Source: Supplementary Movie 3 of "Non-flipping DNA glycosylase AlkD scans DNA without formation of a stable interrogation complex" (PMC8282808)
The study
The authors track single, fluorescently labelled DNA-repair-type proteins (AlkD, its structural homologue AlkF, and an AlkF mutant) on DNA in a flow cell, to compare how they move along it. There are no cells; the proteins are purified.

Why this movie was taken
It shows example trajectories, joined one after another, of AlkF-Δpos, Bacillus cereus AlkF in which three positively charged residues (Arg203, Lys206, Lys207) of a β-hairpin are changed to alanine. The protein carries the dye ATTO-647N (grey-scale signal). The 12 kbp λ-DNA is unlabelled, so not visible; it is stretched between the coverslip and an optically trapped bead. Imaging is HILO fluorescence at 30-75 Hz. Tracks were drawn with TrackMate; the magenta circle is probably the detected spot and the red line its track. The yellow box is not explained. Single panel; the printed clock runs from 0.0 to 6.6 s. Scale bar 1 µm.

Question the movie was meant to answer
How does the labelled mutant protein move over time, in which directions, how far, and how evenly?

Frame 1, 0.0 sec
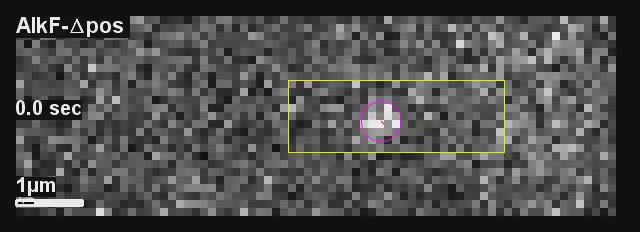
A single AlkF-Δpos protein is probably bound to DNA here, at the start of its recorded path. AlkF is a HEAT-like-repeat relative of AlkD, a glycosylase that excises alkylated bases; AlkF itself lacks excision activity and binds branched DNA, a property attributed to a β-hairpin that AlkD does not have (PMC4433238). From other work, such proteins find targets partly by one-dimensional diffusion: the positively charged binding surface holds them near the phosphate backbone while thermal collisions move them either way, without ATP. They may slide in continuous contact, or hop by briefly detaching and rebinding nearby. In this mutant three positive hairpin residues are alanine. Losing those charges could weaken the grip, reduce friction and shorten binding, or favour hopping, so the movie probes how far and how evenly the mutant moves, and whether it has a preferred direction.

The ATTO-647N signal stands out as one compact patch about half a micrometre wide, set by optics rather than the protein's few-nanometre size. Its track is only a stub, so no motion can be read yet. The DNA is unseen; it probably lies along the box's long axis, where 1 µm would span roughly 3 kbp if nearly fully extended. Binding itself is inferred: a freely diffusing protein would smear over micrometres within one exposure and add only to the haze.

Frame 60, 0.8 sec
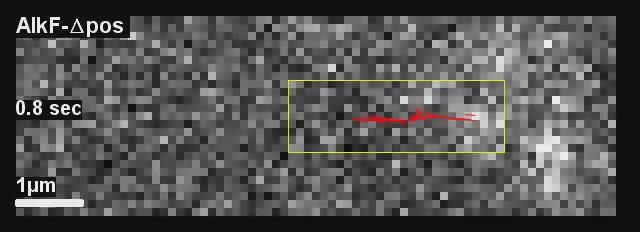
AlkF-Δpos is moving back and forth along the DNA in a way that fits thermally driven one-dimensional diffusion. Its path stays in a narrow strip about 1.8 µm long, roughly 5-6 kbp if the DNA is nearly fully extended, which supports the inferred DNA axis. The protein shuttles over about 0.8 µm until 0.3 s, runs 1.6 µm toward one end by 0.4 s, returns 0.8 µm to mid-strip by 0.5 s, lingers within about 0.3 µm until 0.73 s, and then runs 0.7 µm back toward the same end in only 0.04 s. The two returns from that neighbourhood or toward it argue against a steady pull, though this one path ends 1.4 µm from its start.

Motion is uneven. The 0.4 s excursion is a chain of successive detections with single steps up to 0.6 µm in about 14 ms, and the spot stays for several exposures at its far end, so a real fast run is more likely than a mislinked second molecule. Averaged over the visit the steps give roughly 1.5 µm²/s, at or above what groove-tracking sliding should allow, so brief hops are plausible; the linger is far slower. By 0.8 s no spot is marked, but diffuse signal remains just past its last position, so detachment is not shown.

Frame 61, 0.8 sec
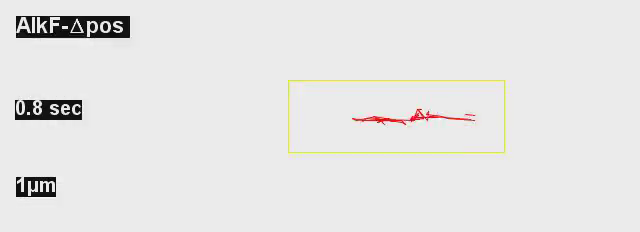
AlkF-Δpos shows no new movement here: the camera image is replaced by a uniform blank while the finished track stays about 1.9 µm long, so this is probably the join between example trajectories rather than a change in the protein or its dye. The first molecule's recorded path therefore ends by 0.8 s. If it ended because the protein left the DNA, the visit was short, as might be expected from a binding surface missing three positive charges. But photobleaching, a missed detection or trimming of the clip would end the track in the same way, and one track without the unmutated protein beside it cannot show that the mutation shortened binding.

What stands from this example is a back-and-forth search over several kilobase pairs with no sustained direction. Whatever follows is probably a different molecule, possibly on another DNA, so its starting position should not be read as a jump by this one.

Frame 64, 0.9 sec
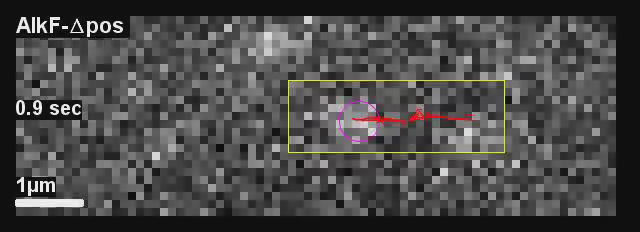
AlkF-Δpos is detected again, and this is probably a new protein at the start of a second example. The ATTO-647N spot sits at the opposite end of the strip from where the first protein was last seen, about 1.7 µm (some 5 kbp) away, and the haze and stuck bright patches around the strip are no longer those seen before the blank. A join between two recordings explains both; a single molecule travelling that far during the blank does not explain the changed surroundings.

The earlier track is simply kept on screen, with the new path laid over the same axis. Overlap between the two therefore shows that DNA was aligned, or that the same DNA was used again, and cannot by itself show one protein rescanning its own path. The clock also runs through the join, so 0.9 s is not a binding time; the first recorded visit lasted about 0.77 s.

A fainter patch near the other end of the strip may be a second molecule or a protein on the glass, but one frame cannot tell.

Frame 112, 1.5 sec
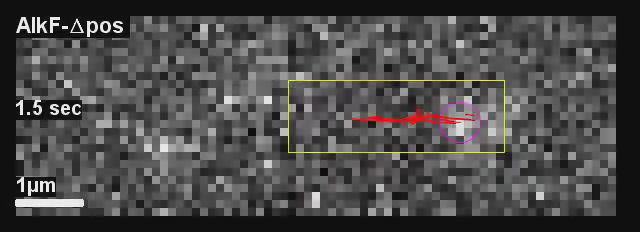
This AlkF-Δpos protein travels across most of the strip by uneven thermal steps. It goes about 0.75 µm from one end toward the middle by 1.0 s, lingers there until 1.1 s, advances about 0.6 µm by 1.2 s, falls back by 0.7 µm by 1.4 s, then runs 0.8 µm toward the opposite end by 1.5 s. The net 1.5 µm (roughly 4-5 kbp) includes a full return to mid-strip, so flow transport remains unlikely. Bright patches outside the box hold nearly fixed positions during the run, perhaps proteins stuck to the glass, so stage drift does not explain the motion.

No single step exceeds about 0.3 µm, and together they give roughly 0.7-1 µm²/s. From other work, ideal groove-tracking sliding is limited to 0.89 µm²/s for hOGG1 and 1.3 µm²/s for EndoV, and friction normally keeps proteins well below that (PMC6300609). The mutant is near that ceiling, so it must meet little friction or hop at times. The spot is missed for one or two exposures around 1.2 s and 1.3 s and found again nearby on a continuous path, which favours missed detection or a short dark interval over release.

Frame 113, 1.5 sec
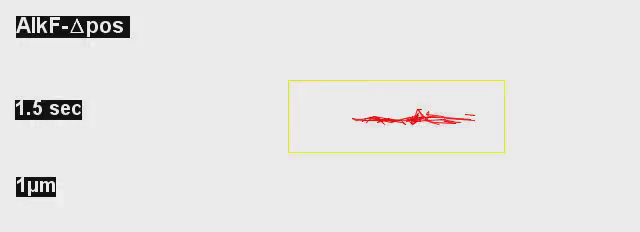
AlkF-Δpos shows no new movement here: the camera image is again a uniform blank while the finished track stays on screen, as at the earlier join, so this is probably the end of the second example. The blank says nothing about whether the protein is still bound, because the clip was cut while its ATTO-647N spot was still being detected.

The second recorded visit therefore lasts at least about 0.65 s and ends with the protein near one end of the strip. Losing three hairpin charges did not prevent an association of that length, probably because the remaining binding surface can still hold the protein near the backbone. Two chosen visits cannot give a typical binding time, and 1.5 s on the clock adds separate visits together.

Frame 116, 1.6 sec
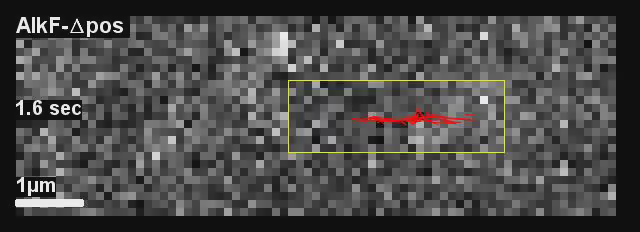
AlkF-Δpos has no marked spot yet in what is probably the opening of a third example. The camera image is back and the track has not grown, so no movement is recorded. The stuck bright patches around the strip are the same as before the blank, so this clip probably comes from the same field, and may use the same DNA.

Because the image follows a cut, the missing spot does not show that the previous protein left the DNA, bleached or blinked; it may just be the moment before the next visit is picked up. Weak, diffuse signal lies over the part of the strip near one end, hardly above the noise. It could be a protein smeared by fast motion within one exposure, or one that is just arriving.

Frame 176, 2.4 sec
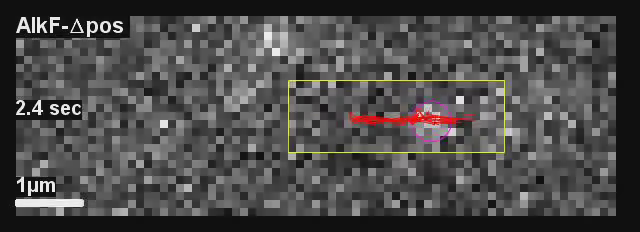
AlkF-Δpos, in this third example, makes one long trip along the strip and back. It is first detected near one end at 1.6 s, covers about 0.8 µm to mid-strip by 1.7 s, pauses there until almost 1.9 s, and reaches the other end by 2.0 s, 1.7 µm (roughly 5 kbp) from its start. It then wanders over about 0.5 µm until 2.2 s and returns some 1.4 µm by 2.3 s, ending past mid-strip.

Each run looks directed, but diffusion near 1 µm²/s would carry a protein about 0.9 µm in 0.4 s by chance, and the opposite directions argue against steady flow transport. Steps stay below about 0.35 µm and give 0.8-0.9 µm²/s, much as in the previous visit.

At 2.1 s two ATTO-647N spots are detected together, 1.8 µm apart. The original spot continues its path, so a second protein or a glass-bound one appeared for a single exposure near the far end. Other molecules do therefore come close enough to confuse a track, although this one was not mislinked. The visit itself lasts about 0.8 s.

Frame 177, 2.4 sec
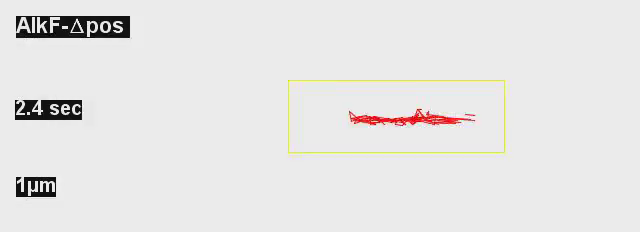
AlkF-Δpos shows no new movement here. The camera image is blank for the third time and the track still spans about 1.8 µm, so this is probably the end of the third example. The spot was still being detected just before the cut, a little past mid-strip, so nothing can be said about whether the protein then left the DNA.

The three finished visits last about 0.65-0.8 s each, and the clock simply adds them. Each covers 1.5-1.8 µm, about what free diffusion near 0.8-1 µm²/s should cover in that time. The first two proteins ended well toward one end, and the third went the other way and came back, so there is still no shared direction. The overlap of their paths shows that several proteins explored the same length of aligned DNA, which is weaker evidence for rescanning than one protein's own reversals.

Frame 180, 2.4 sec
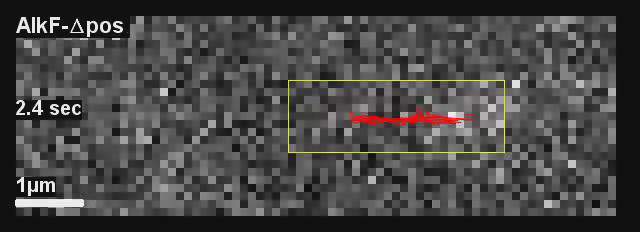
AlkF-Δpos has no marked spot as the camera image returns, and the track keeps its roughly 1.8 µm extent, so no new movement is recorded. Much of the bright material that surrounded the strip before the blank is gone, so this is probably the start of a fourth example recorded at another time or on another DNA.

Brighter pixels are scattered over the part of the strip near one end. They could be ATTO-647N signal from a protein already on the DNA and too smeared for the tracker to mark. Diffusion near 1 µm²/s would widen a spot by only about 0.2 µm in one 14 ms exposure, so a broader patch could also mean a protein that is just landing, more than one molecule, or noise. The absence of a mark right after a join is not evidence that the previous protein detached.

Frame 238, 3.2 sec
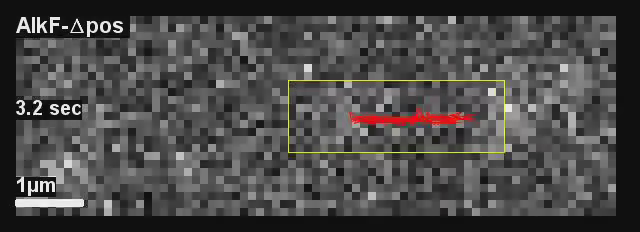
AlkF-Δpos, in this fourth example, drifts slowly at first and then crosses most of the strip. It starts near one end at 2.4 s, moves about 0.4 µm inward by 2.6 s, and stays within about 0.2 µm until almost 2.8 s. After a short outward move it runs 1.3 µm (roughly 4 kbp) toward the other end between 2.8 and 3.0 s, comes back 0.5 µm by 3.1 s, and returns to that end by 3.2 s.

The long run is built from many small displacements with brief reversals in it. No single step exceeds 0.3 µm, so it is not one jump and need not be a long hop. The whole visit gives about 0.65 µm²/s, within reach of groove-tracking sliding with little friction. A pause of this length next to such a run might reflect closer contact with the DNA, but a single random walk also produces such stretches.

This protein's net travel of about 1.4 µm is opposite to that of the first two, which again argues against flow. At 3.2 s no spot is marked and no signal stands out where the protein just was; detachment, bleaching and blinking remain open.

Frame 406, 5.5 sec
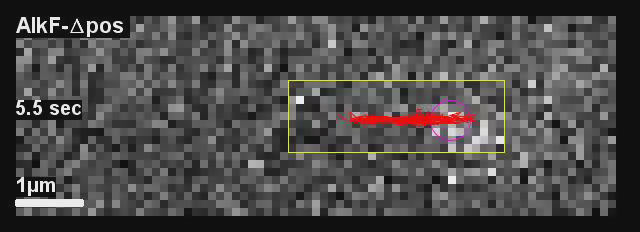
Two further AlkF-Δpos examples play in this interval, separated by blanks at 3.2, 4.2 and 5.4 s, and a new spot now opens another. The first of them, 3.3-4.2 s, lingers near one end, climbs 1.9 µm (nearly 6 kbp) to the other by 3.9 s, falls back 0.8 µm, and returns to that end by 4.2 s, at about 0.8 µm²/s. The second, 4.2-5.4 s, moves 1.1 µm inward from just beyond the strip's far end by 4.4 s, stays within about 0.7 µm of mid-strip until 5.2 s, then goes 0.7 µm back in 0.03 s, at about 0.6 µm²/s overall. Its signal is gone for the last exposures before the cut, which would fit release or bleaching.

The strip has lengthened only by 0.1-0.2 µm, to about 2 µm, although several proteins have now moved over it. Each visit covers about what free diffusion predicts for its short duration, so no boundary is required. Yet several paths turn back or end at nearly the same place at one end, which could mark the DNA's end, the bead beside it, or the limit of focus.

The new spot is near that end. Bright ATTO-647N signal extends 0.3-0.5 µm beside the track, mostly off the DNA axis, so a second protein may be there and this position is less secure.

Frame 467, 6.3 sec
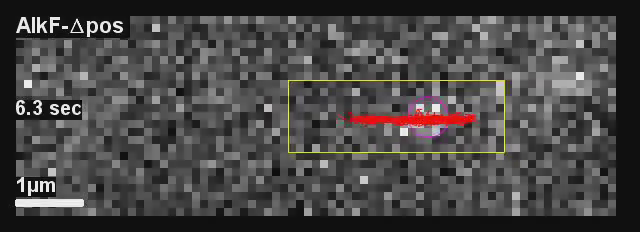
AlkF-Δpos, in this newest example, diffuses within about 0.8 µm (roughly 2.5 kbp) of one end over these 0.8 s, missing only single exposures. It hovers near that end, reaches it by 5.85 s, moves 0.8 µm toward mid-strip by 6.0 s, comes back about 0.65 µm by 6.2 s, then shifts 0.5 µm inward by 6.3 s. The reversals again argue against flow transport.

The steps suggest roughly 0.4-0.6 µm²/s, somewhat below the visits before it. That could mean closer contact with DNA and fewer hops, but random walks of this length vary by as much. The protein reaches the same limit where earlier proteins turned back, which is compatible with a boundary there or with chance.

The signal beside the track at 5.5 s has largely gone by 5.6 s while the spot follows a continuous path, so the tracked protein is probably the one on the DNA and the extra signal another molecule that passed or left.

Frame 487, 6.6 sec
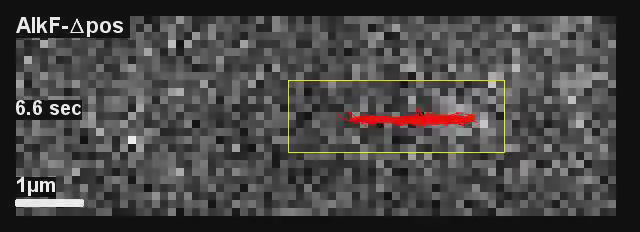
AlkF-Δpos keeps diffusing back and forth, now in larger swings. After moving about 0.3 µm outward it runs 0.8 µm toward mid-strip by 6.4 s, stays there for about 0.05 s, then goes 1.2 µm (nearly 4 kbp) back to the end within about 0.08 s, most of it in 0.03 s, and retreats 0.4 µm by 6.6 s. Only single exposures lack a detection on this path, which favours missed detection or brief darkening over release and rebinding.

These steps average roughly 2 µm²/s or more, several times the value just before. Burst-like motion of this kind could come from brief hops, in which the protein loosens from the groove. But it rests on about fifteen steps, and swings this large are expected now and then from a single random walk near 0.9 µm²/s, so a lasting change of mode is not shown.

At 6.6 s no spot is marked, yet diffuse signal remains around its last position, so detachment is not shown. This last visit spans about 1.1 s and ends close to where it began. The accumulated track stays about 2 µm long: several mutant proteins in turn moved unevenly both ways without a shared drift.

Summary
AlkF-Δpos appears to search DNA by one-dimensional diffusion. Its remaining binding surface probably holds it near the backbone while thermal collisions move it either way without ATP. The ATTO-647N spot stays in one narrow strip, which reveals the axis of the unseen DNA. Blanks at 0.8, 1.5, 2.4, 3.2, 4.2 and 5.4 s separate seven example visits, with changed surroundings after several of them, so the clock adds up separate proteins or visits and 6.6 s is not a binding time. The visits last about 0.65 to 1.15 s and cover 1.25 to 1.9 µm each, roughly 4 to 6 kbp. The first makes a fast 1.6 µm excursion around 0.4 s; the second crosses the strip by 1.5 s; the third goes 1.7 µm to the other end and returns; the fourth runs 1.3 µm between 2.8 and 3.0 s; the fifth climbs 1.9 µm; the sixth mostly stays near mid-strip; the seventh stays near one end until 6.3 s, then swings by up to 1.2 µm. At 2.1 s a second spot appears for one exposure.

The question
The movie answers this largely. The mutant moves both ways along the DNA without a shared drift: net displacements are about 1.4-1.6 µm one way in three visits, 0.5-1.4 µm the other way in two, and small in the rest. The accumulated range is about 2 µm. Motion is uneven, with steps of about 0.1 µm in a typical 14 ms exposure and up to 0.6 µm. Together the visits give about 0.9 µm²/s (0.6 to 1.5 between visits). The same measurement gives roughly 0.3 µm²/s for four visits of unmutated AlkF in its companion movie, and roughly 0.1 µm²/s for AlkD in another, so losing the hairpin charges seems to speed the protein up. These are few, selected examples taken at different frame rates. From other work, ideal groove-tracking sliding is limited to about 0.9-1.3 µm²/s for hOGG1 and EndoV (PMC6300609), so the mutant moves near that ceiling. The movie cannot establish typical binding time or separate hopping from nearly frictionless sliding.

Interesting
1. The mutant diffuses about three times faster than unmutated AlkF. The positive hairpin may act as a brake by contacting the DNA, and without it the protein may slide with less friction or hop more. I am fairly sure of the difference in these clips, unsure of the cause. Measuring many tracks of both proteins at several salt concentrations would help: faster diffusion at higher salt would favour hopping, as seen for EndoV (PMC6300609).

2. Lingering alternates with fast runs, as at 0.5-0.73 s followed by 0.7 µm in 0.04 s, and at 2.6-2.8 s followed by 1.3 µm. The protein may switch between closer and looser contact. Confidence is low, because a single random walk nearly reproduces both the quietest and the fastest stretches. Hidden-state analysis of many tracks would test it.

3. Several proteins turn back or stop at nearly the same place at one end, and the explored 2 µm is about half of a 12 kbp DNA (roughly 4 µm extended). Haze lies beyond that end in several examples, where the AlkD movie shows a large bright object that is probably the bead. This could be the DNA's end or the limit of focus, but each visit is also no wider than free diffusion predicts. Staining the DNA after tracking and mapping turning points would tell.

